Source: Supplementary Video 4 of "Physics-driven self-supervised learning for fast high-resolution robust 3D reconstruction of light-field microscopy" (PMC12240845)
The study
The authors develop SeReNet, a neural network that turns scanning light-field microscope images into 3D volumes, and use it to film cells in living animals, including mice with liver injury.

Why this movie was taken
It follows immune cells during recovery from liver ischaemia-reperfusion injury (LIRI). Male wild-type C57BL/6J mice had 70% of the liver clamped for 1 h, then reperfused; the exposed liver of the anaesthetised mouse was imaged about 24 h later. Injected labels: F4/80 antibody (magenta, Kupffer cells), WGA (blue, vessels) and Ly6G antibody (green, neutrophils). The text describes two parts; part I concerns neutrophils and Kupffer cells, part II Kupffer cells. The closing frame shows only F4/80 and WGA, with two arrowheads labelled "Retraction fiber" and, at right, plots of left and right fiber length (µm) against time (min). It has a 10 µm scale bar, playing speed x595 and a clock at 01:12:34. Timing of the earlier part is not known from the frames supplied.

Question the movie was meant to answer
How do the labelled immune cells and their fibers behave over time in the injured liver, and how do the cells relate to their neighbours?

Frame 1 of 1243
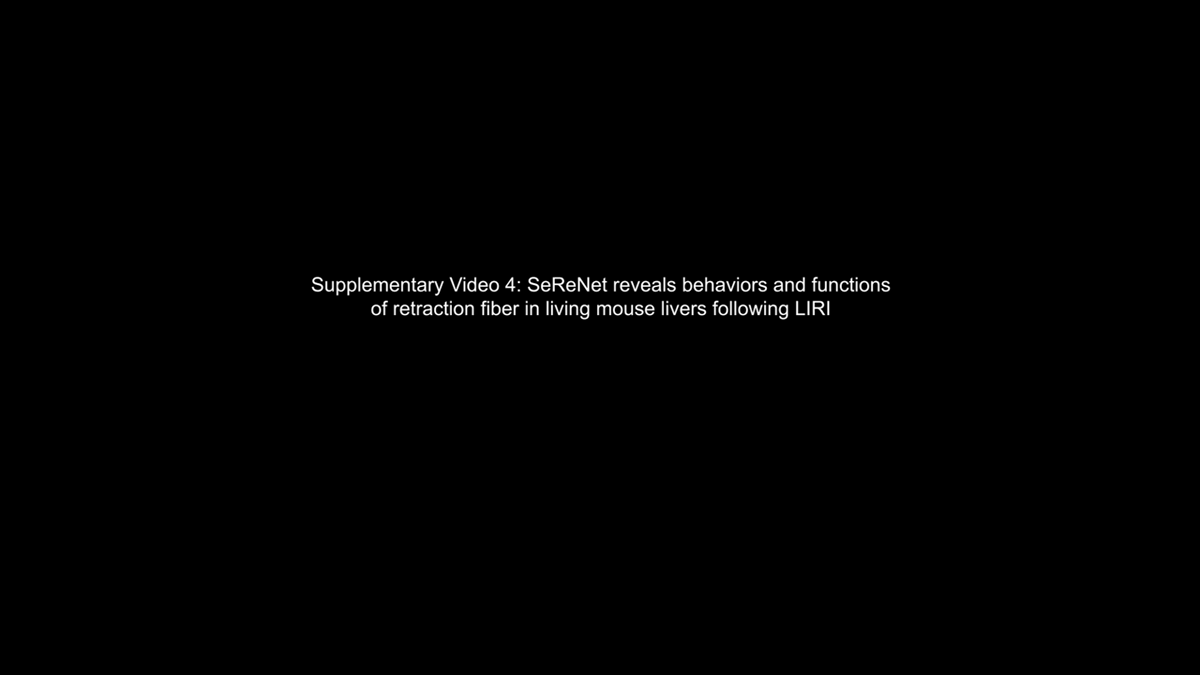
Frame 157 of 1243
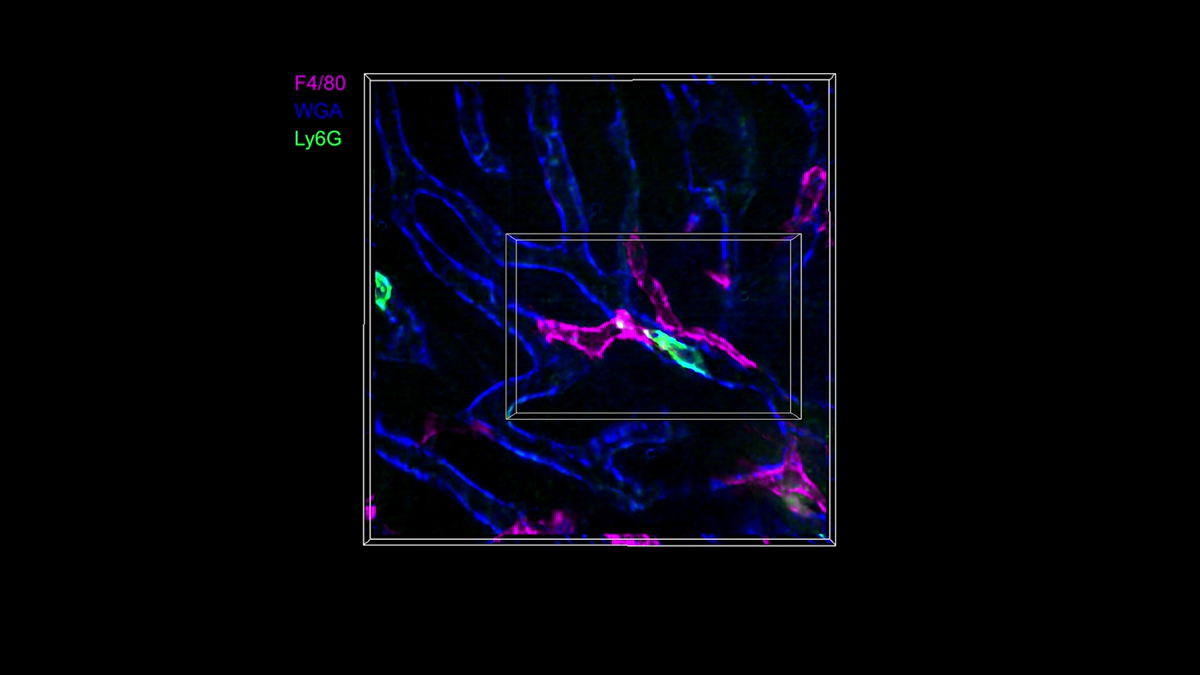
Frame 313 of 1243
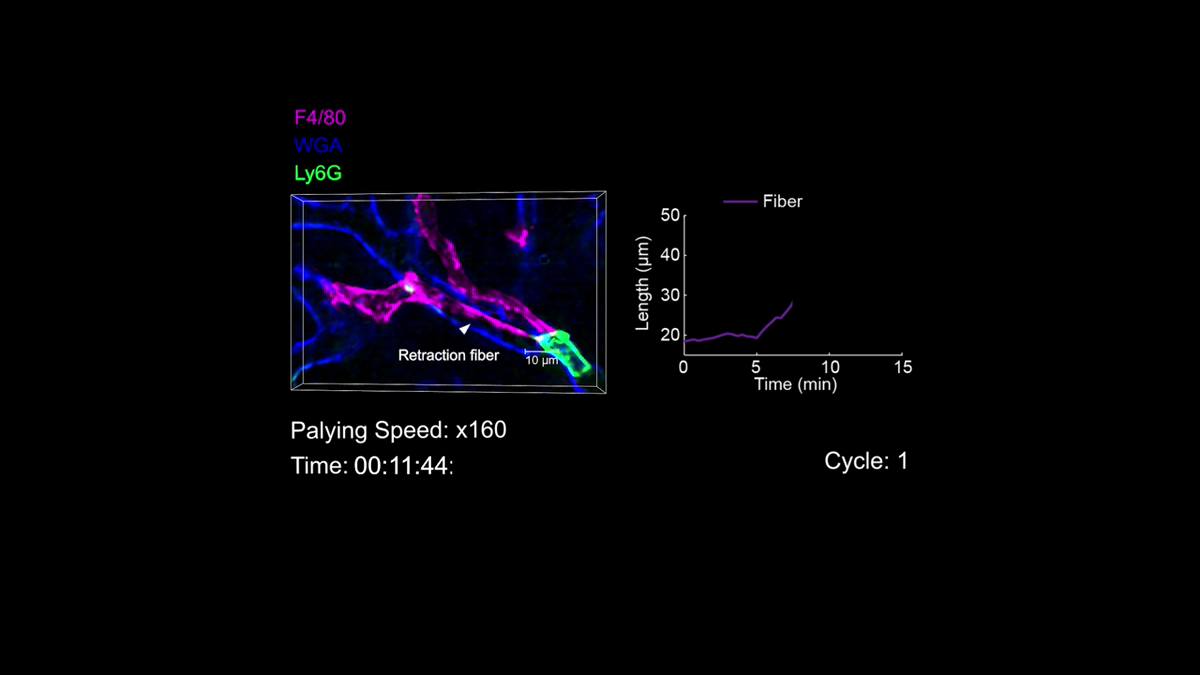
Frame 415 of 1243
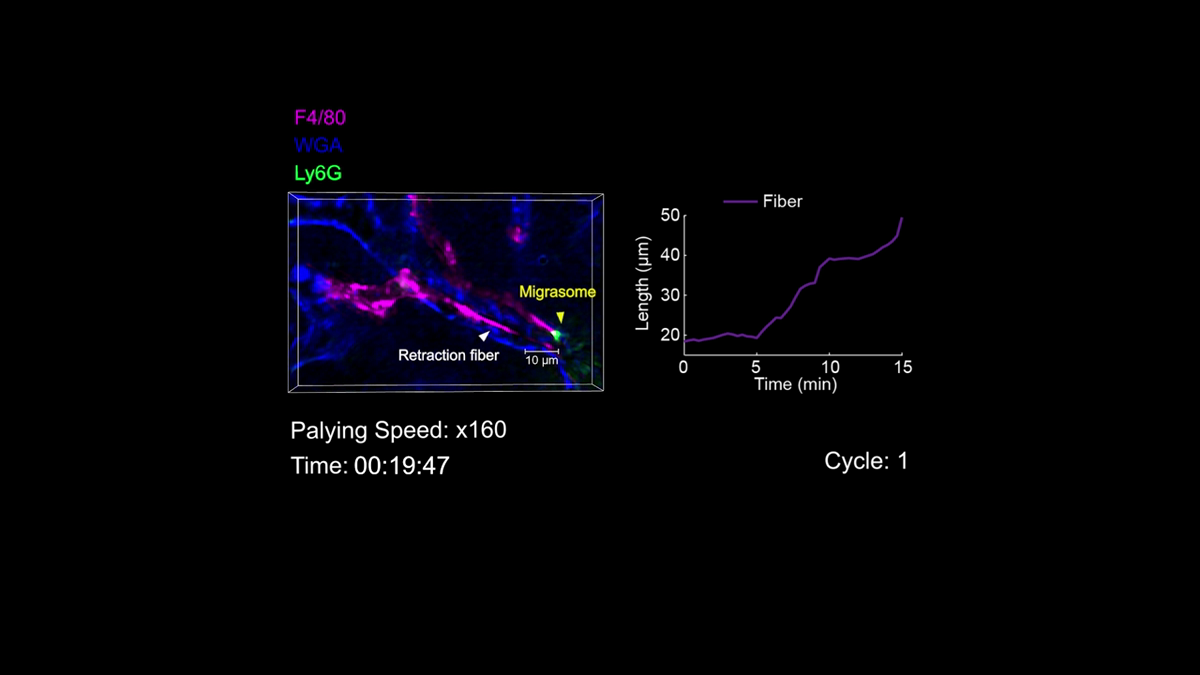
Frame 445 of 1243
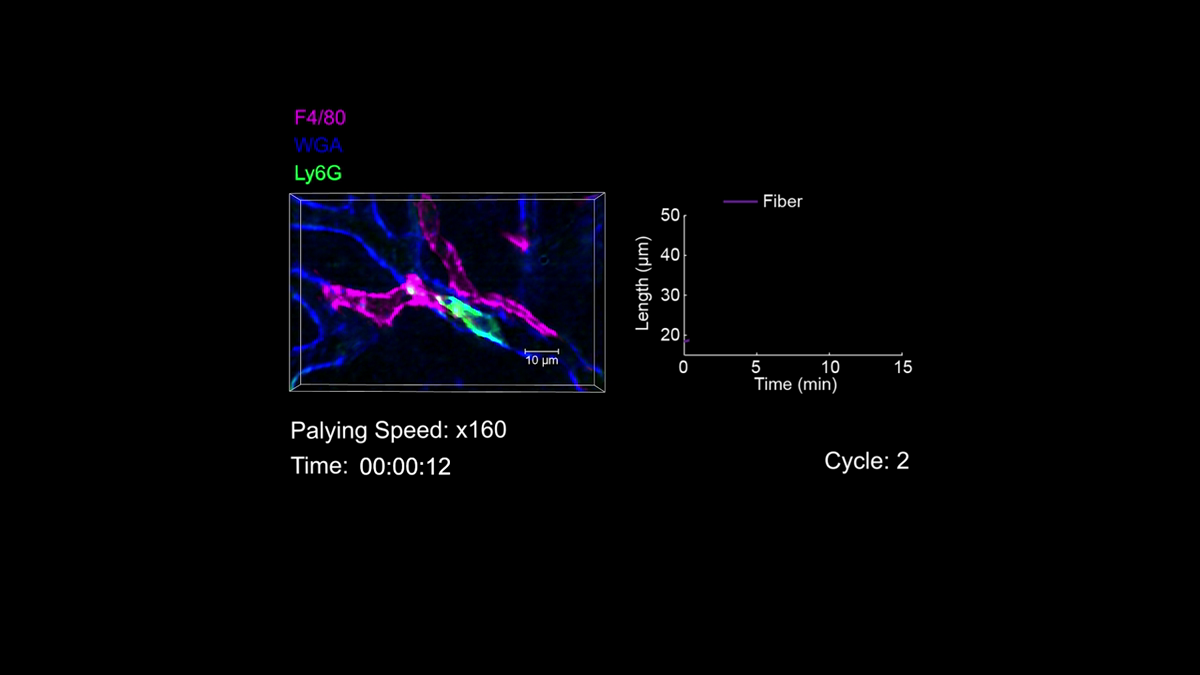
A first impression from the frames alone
The labelled retraction fiber carries Kupffer marker, yet it lengthens behind a moving neutrophil. Seen: an F4/80 strand follows the neutrophil's rear along the vessel while the Kupffer body barely moves. An F4/80/Ly6G overlap point stays at the neutrophil's rear as it moves (clearest in 249, 284, 462 and 497). Established: a classical retraction fiber is left by the cell that moves away. Inference: one cell type may be drawing a tether out of another, which is a different mechanical relation. Alternatives are a Kupffer process following the neutrophil by its own growth, or a pre-existing process along its flank being uncovered.

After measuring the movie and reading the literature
Kupffer-cell strand lengthens behind a departing neutrophil
In one filmed event in an injured mouse liver, a thin strand carrying the Kupffer-cell marker stays at the rear of a crawling neutrophil and lengthens as it leaves; the source paper already reports this, and the movie cannot tell whether the neutrophil pulls the strand or the Kupffer cell extends it.

First, the limits. This is one neutrophil and one Kupffer cell, shown twice. No force, ablation, actin or lineage test is possible from the movie, so who does the pulling is untested. Neither of the two other movies opened can show it.

Kupffer cells are macrophages fixed in the liver sinusoids; neutrophils crawl past them. A classical retraction fiber is left by the cell that moves (established). The first reader noticed that here the fiber carries the marker of the cell that stays.

That is right for this event. After registering the rotating replay, the F4/80 front, found without reference to the neutrophil, advances at 3.0-3.7 µm/min against 2.9 for the neutrophil's rear over the first six minutes. They share departures from a straight line (detrended r 0.53-0.74), which none of 20 shifted pairings matched. The F4/80 tip lies about 4-5 µm into the rear. The strand is essentially free of Ly6G. The Kupffer junction drifts 0.1-0.2 µm, and a neighbouring Kupffer strand ends in the same place within about 2 µm. The vessel ahead is dark for F4/80 early on, so a ready-made process being uncovered is unlikely. Later, tip and rear are not independent in my measurement. The final length, about 50 µm, agrees with the published 49; the animated curve is nevertheless out of step with the pictures.

What drives the strand is open. It thins from about 1.8 to 1.2-1.3 µm by frames 553-568, which the control strand does not, as stretching would give. But it widens again to 1.74 µm by frame 601 while still long, and the control strand dims too. In Part II, Kupffer fibers extend and retract with no neutrophil shown. I put drawing-out by the neutrophil at about 50% and self-driven growth of an attached process at about 40%. Transfer of F4/80 to a neutrophil fiber is unlikely, since the neutrophil fiber in Fig. 4f is Ly6G-positive.

The source paper reports the phenomenon: the departing neutrophil "was pulled by a thin retraction fiber extending from the KC", with "retraction fiber length of the KC" plotted. The nearest other paper opened, PMC11994454, shows fibers between immune cells in vivo, with the NK and neutrophil fibers belonging to the migrating cell. Only the direction of force remains as a different reading. Result: real, already in the paper, with a mechanical question left that this movie cannot settle.

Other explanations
(a) Kupffer process growing by itself while holding or following the neutrophil: about 40%. For: Part II fibers (two fibers of one Kupffer cell, several cycles) extend without a neutrophil on show; the width recovery. Against: zero-lag co-fluctuation with the rear. Differs from the best reading only in who supplies the force.
(b) Pre-existing process along the flank uncovered: about 5%. Against: F4/80 dark ahead of the rear. A process below the display floor is not excluded.
(c) Neutrophil retraction fiber that picked up F4/80: about 5%. Against: Ly6G 0-2 on the strand, whereas the neutrophil fiber of Fig. 4f is Ly6G-positive. For: surface antibodies only.
(d) Channel bleed or projection overlap: under 5% for the strand; a few µm of the overlap at the rear could be resolution or depth projection.

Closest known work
PMC12240845 (source, opened by passages): the same event and same cell of origin; differs only in saying the Kupffer fiber pulls the neutrophil. PMC11994454 (nearest other paper, opened by passages): NK cells adhering to F4/80 macrophages in spleen form retraction fibers and migrasomes inside them; dendritic and T cells contact through elongating fibers; neutrophil fibers break into retractosomes in liver. Differs: the NK and liver fibers belong to the migrating cell. PMC3365896 (opened by passages): lymphocytes with macrophage CD169 blebs; authors favour acquisition during preparation and did not see it live. PMC8230032 (abstract only): tethers pulled from neutrophils under flow, opposite ownership. PMC9358840 (abstract only): neutrophil trogocytosis. Left as new: only the untested direction of force.

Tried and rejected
First kymograph detection was captured by the arrowhead and scale bar and discarded. The first width series after frame 541 was confounded by the neighbouring strand and replaced by a narrow-window series with a control strand. Automatic digitising of the Part II curves gave peak times that do not match the drawn plots, so its rates (1.5-2.8 µm/min) are not used. A lag test leans to the rear moving first, but at about 6 s per frame against a 1/20 acquisition entry it is too fine to use as evidence. A waiting strand was looked for in early frames and not seen. Cycle 2 as a repeat: rejected. Searches for a Kupffer tether drawn by a neutrophil found no independent report (open papers, titles and abstracts only).

